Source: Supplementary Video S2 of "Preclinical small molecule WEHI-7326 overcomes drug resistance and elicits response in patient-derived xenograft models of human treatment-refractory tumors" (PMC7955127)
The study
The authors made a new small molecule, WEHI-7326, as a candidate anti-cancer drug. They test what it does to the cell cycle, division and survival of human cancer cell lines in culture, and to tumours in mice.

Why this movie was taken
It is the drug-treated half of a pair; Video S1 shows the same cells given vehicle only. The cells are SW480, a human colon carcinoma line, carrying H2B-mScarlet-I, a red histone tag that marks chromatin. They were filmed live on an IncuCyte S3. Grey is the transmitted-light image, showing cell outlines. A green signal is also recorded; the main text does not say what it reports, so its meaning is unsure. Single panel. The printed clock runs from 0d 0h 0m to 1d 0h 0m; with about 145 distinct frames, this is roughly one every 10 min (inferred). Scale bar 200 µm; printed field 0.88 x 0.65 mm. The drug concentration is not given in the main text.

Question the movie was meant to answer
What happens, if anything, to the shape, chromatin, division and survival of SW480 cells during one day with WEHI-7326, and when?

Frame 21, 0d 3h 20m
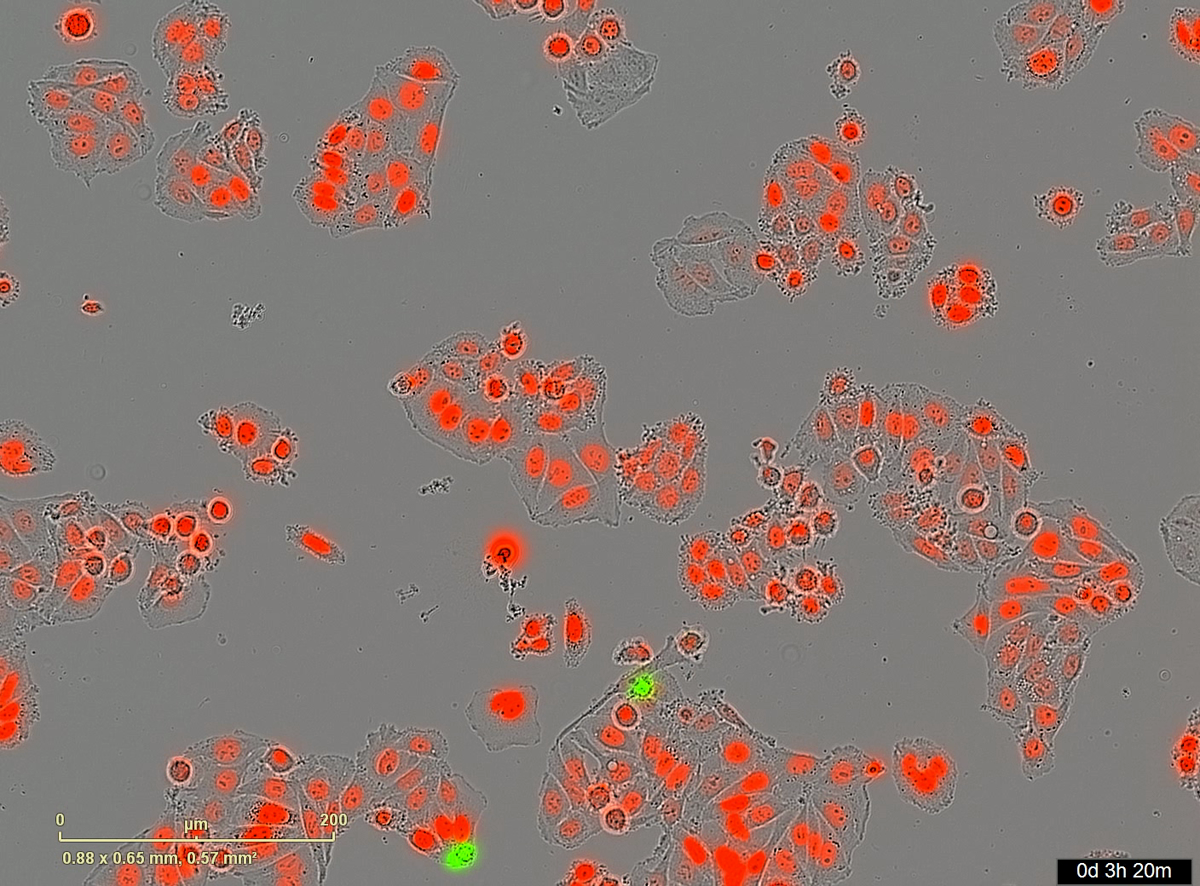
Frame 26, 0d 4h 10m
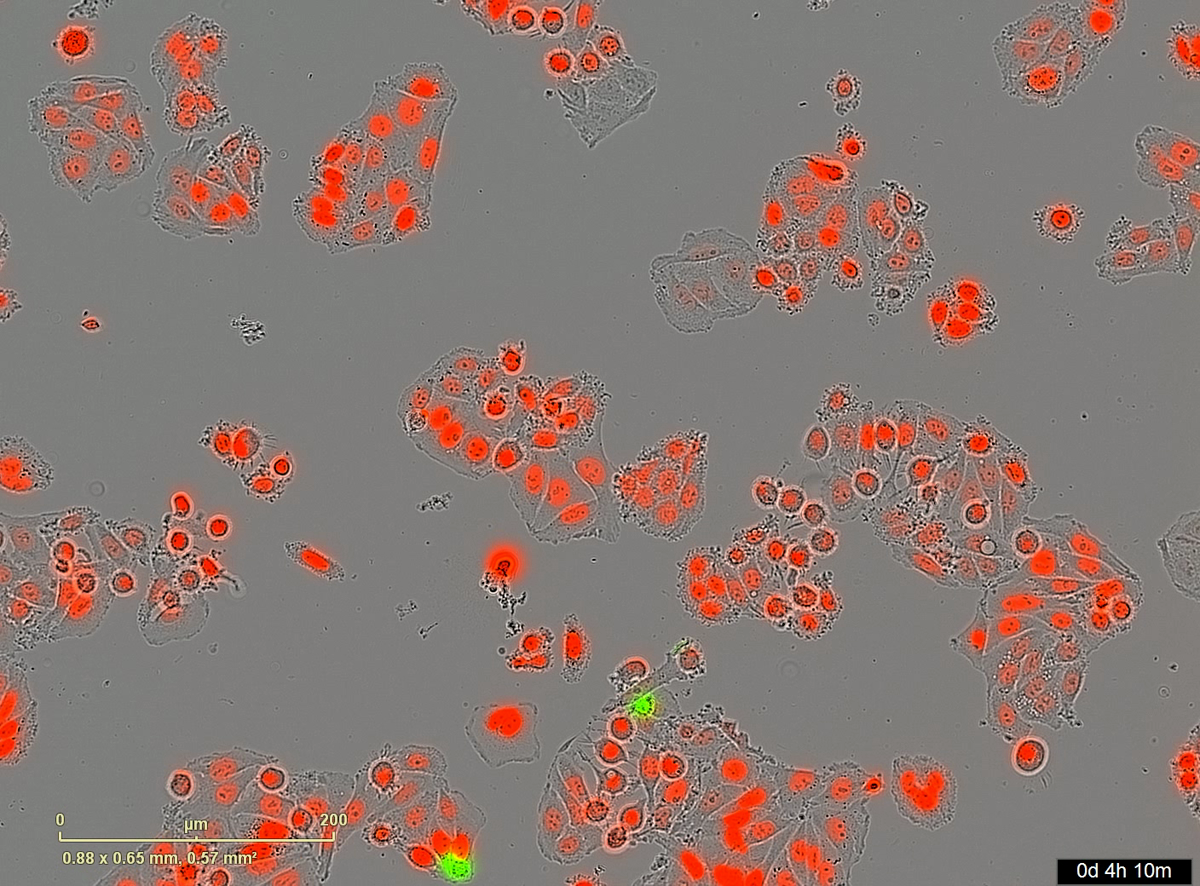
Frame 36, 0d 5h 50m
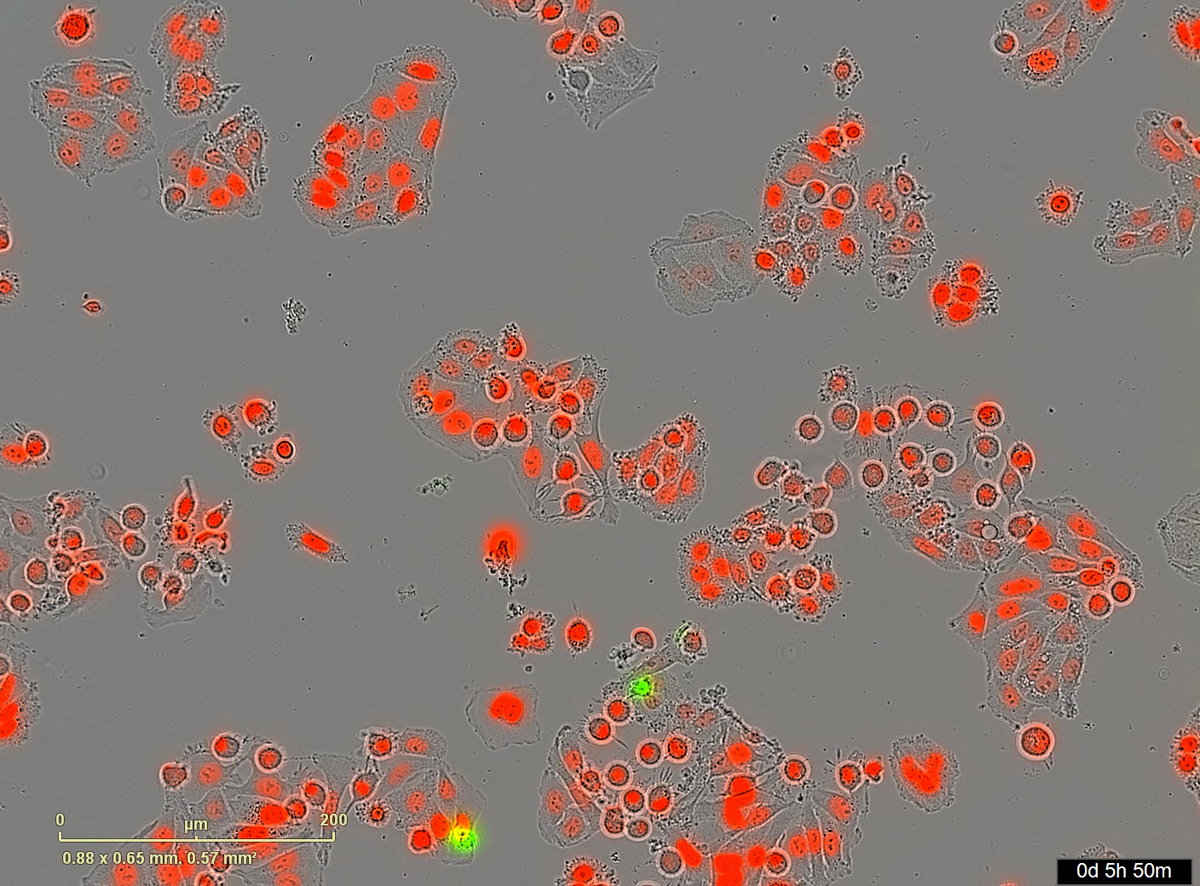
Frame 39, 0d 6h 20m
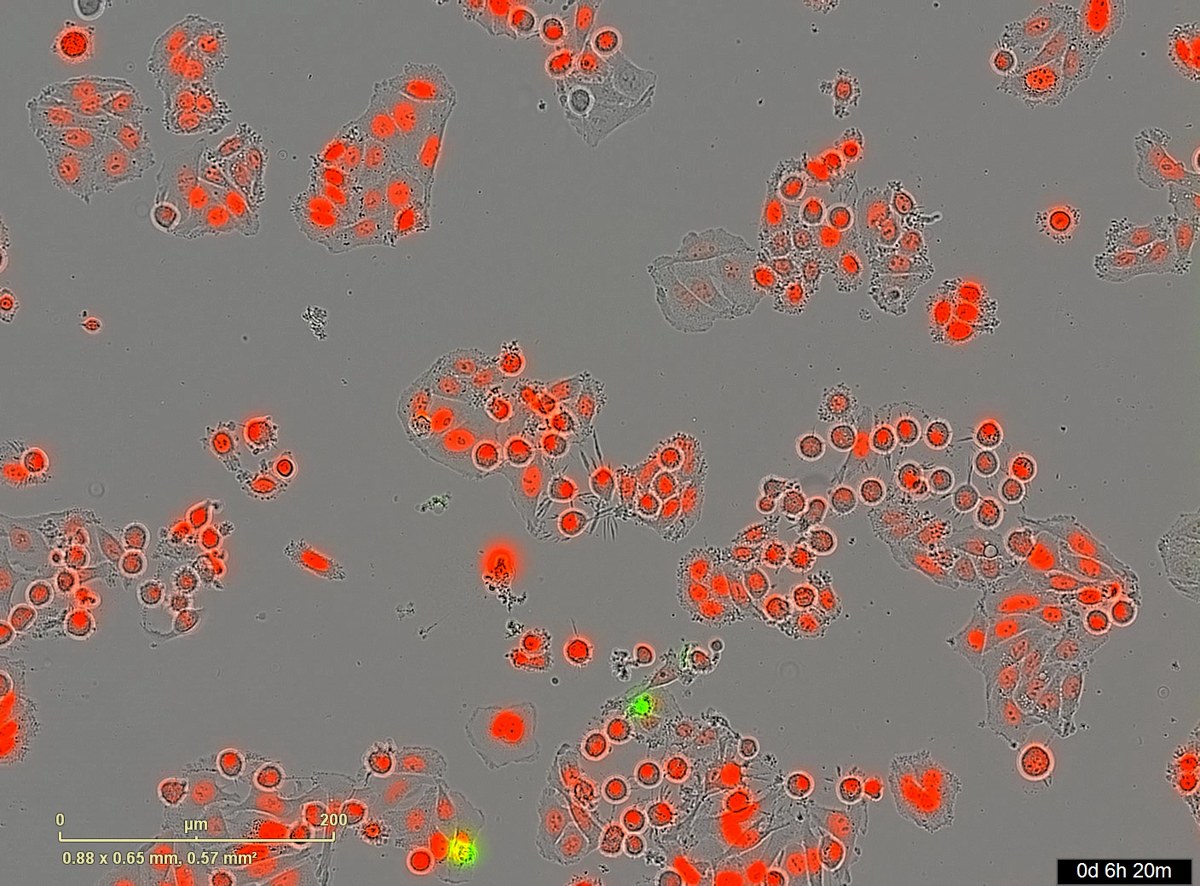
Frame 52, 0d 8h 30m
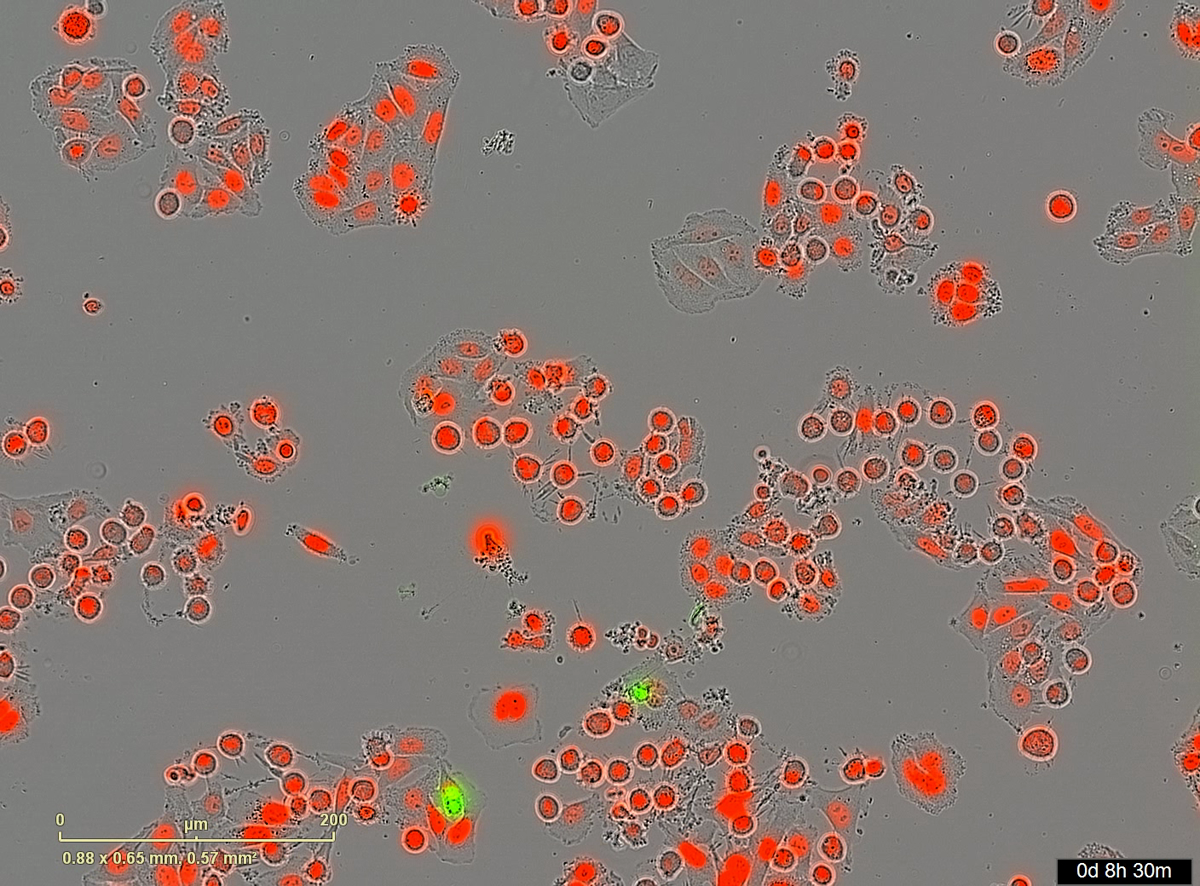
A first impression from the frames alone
Escapees from long mitotic arrest re-form one smooth nucleus instead of an obviously fragmented one. Seen: several cells go from sphere through a ragged stage to flat, each with a single H2B mass. In the isolated cell, dark nucleoli are visible again by 24h. Established: in many lines, slippage out of microtubule-poison arrest often leaves multilobed or micronucleated cells, because scattered chromosomes are wrapped separately. Inference: the chromosomes may stay clustered during arrest here, for example on a monopolar or collapsed spindle. That would be a clue to how WEHI-7326 acts. The low resolution could hide micronuclei.

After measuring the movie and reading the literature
Some drug-blocked cells rebuild one smooth nucleus
In one movie of colon cancer cells given WEHI-7326, 11 of 17 cells that were followed out of a long block in division ended with one nucleus that looked smooth by eye, and 6 of 17 ended with a lobed, compartmented or satellite-bearing nucleus.

The first reader saw cells leave a long mitotic arrest and rebuild one smooth nucleus. This holds for some escapees. Following 17 cells that were flat near the end back through their rounded stage, I scored 11 as single and smooth and 6 as lobed, mottled, compartmented or with a satellite. Scoring was by eye, unblinded and on chosen cells. Without five cells of uncertain identity it is 9 of 12; moving two borderline cells makes it 9 of 17. An automated shape measure failed in crowded places and cannot back the count.

The isolated cell is clearest. It rounds after about 8 h, stays a sphere for nearly six hours with one compact chromatin mass, turns ragged at about 15 h and by about 16.5 h is flat and undivided. Its chromatin is briefly a lumpy bar and a dumbbell, then one ellipse. The new nucleus is as smooth as the old (solidity 0.95-0.97 against 0.96) and grows from 315 to 424 pixels as dark nucleolus-like spots return. The cell between the right island's lobes also ends with one roundish nucleus. Against this, cell 15 keeps a separate small nucleus for over seven hours, and a left-cluster cell becomes lobed. Red is clipped, so small micronuclei would be missed.

The sampled vehicle cells divide promptly, so slippage could not be compared; some control nuclei are irregular too.

Why one nucleus forms is untested here. Compact chromatin in arrest is seen in the cells followed closely, though cell 20 looks speckled. The authors show a chromosome clump and name bundling, and at the movie's dose, 1 uM, report no spindle and depolymerised tubulin. This speaks against the reader's monopolar spindle and fits chromosomes left together because no microtubules pull them apart.

Such outcomes are already in print. Eribulin with an Aurora B inhibitor leaves one nucleus in about half of slipped HeLa cells, against many with paclitaxel. Kinesin-5 inhibitors mostly leave one large nucleus. Nocodazole makes slipped nuclei more regular. One smooth nucleus therefore cannot tell these drug classes apart.

What remains is a new instance: some SW480 cells appear to slip from WEHI-7326 within a day. I found no description of this in the parts of the paper I read; it reports no significant slippage, but in another line and by a >4N test that would not register 4N cells (inference). Matched nocodazole and Eg5-inhibitor movies with lamina and tubulin labels would be needed to go further.

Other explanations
1. Micronuclei hidden by resolution and clipping. FOR: clipped red, 0.64 um/px. AGAINST: compartments are visible in #5, #15, #22; smooth border in the averaged isolated cell. About 13% for most of the smooth set; missing a few small ones is very likely. Not excluded by any test here.
2. Monopolar or collapsed spindle (the reader's example). FOR: slipped cells after kinesin-5 inhibition mostly have one large nucleus. AGAINST: no spindle and diffuse tubulin at this dose in the paper; spindle not imaged in this movie. About 7%.
3. Aborted anaphase or furrowing in the exit step. FOR: bar at 91-93 and dumbbell at 95 in the isolated cell. AGAINST: it ends undivided with one ellipse; cell squeezing during blebbing would look the same. About 3% as the main explanation.
4. Wrong identity, neighbours moving in. FOR: #8, #9, #20, #22, #27 pass through crowded blebbing. AGAINST: isolated cell; 9 of 12 smooth without them. About 4%.
5. Dying cells. FOR: blebbing, which the paper reads as apoptotic. AGAINST: re-spreading, nuclear growth 315 to 424 px and no visible green (SYTOX) in the isolated cell; later fate not filmed. About 3%.

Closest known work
NEAREST: PMC5711930 (opened, passages). HeLa slipping from eribulin plus hesperadin: single nucleus in about half; paclitaxel: multiple nuclei and micronuclei. Same: mixed outcome with many single nuclei after a microtubule destabiliser; our 11 of 17 is compatible. Differs: forced by Aurora B inhibition, other drug and line.
PMC5717346 (opened): review; many micronuclei after paclitaxel, mostly one large nucleus after kinesin-5 inhibitors, eribulin intermediate in tumours. Cites Samwer 2017 on forming a single nucleus (not opened).
PMC13672370 (opened, passages): in RPE-1, slipped nuclei are deformed by microtubules and nocodazole makes them more regular; slippage by monastrol plus an MPS1 inhibitor.
PMC6274067 (opened, passages): review; micro- and multinuclei are frequent after microtubule poisons.
PMC7955127 (source): chromosome bundling, no spindle.
LEFT AS NEW: only the case, SW480 with WEHI-7326, 17 scored cells in one movie.

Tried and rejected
First crop missed the cell because of stage offset; fixed by registration. Automated solidity rejected as a group test: masks merge with neighbours, values change with threshold, and it fails on cells seen to be smooth. DNA amount before and after rejected: red is clipped, and the summed signal drifts 144 to 121 to 138 within one undivided cell. Searches 22-28: among titles and openings returned, no other WEHI-7326 paper and no study of SW480 nuclear shape after slippage. Monopolar spindle disfavoured by the paper's tubulin images, not by this movie.

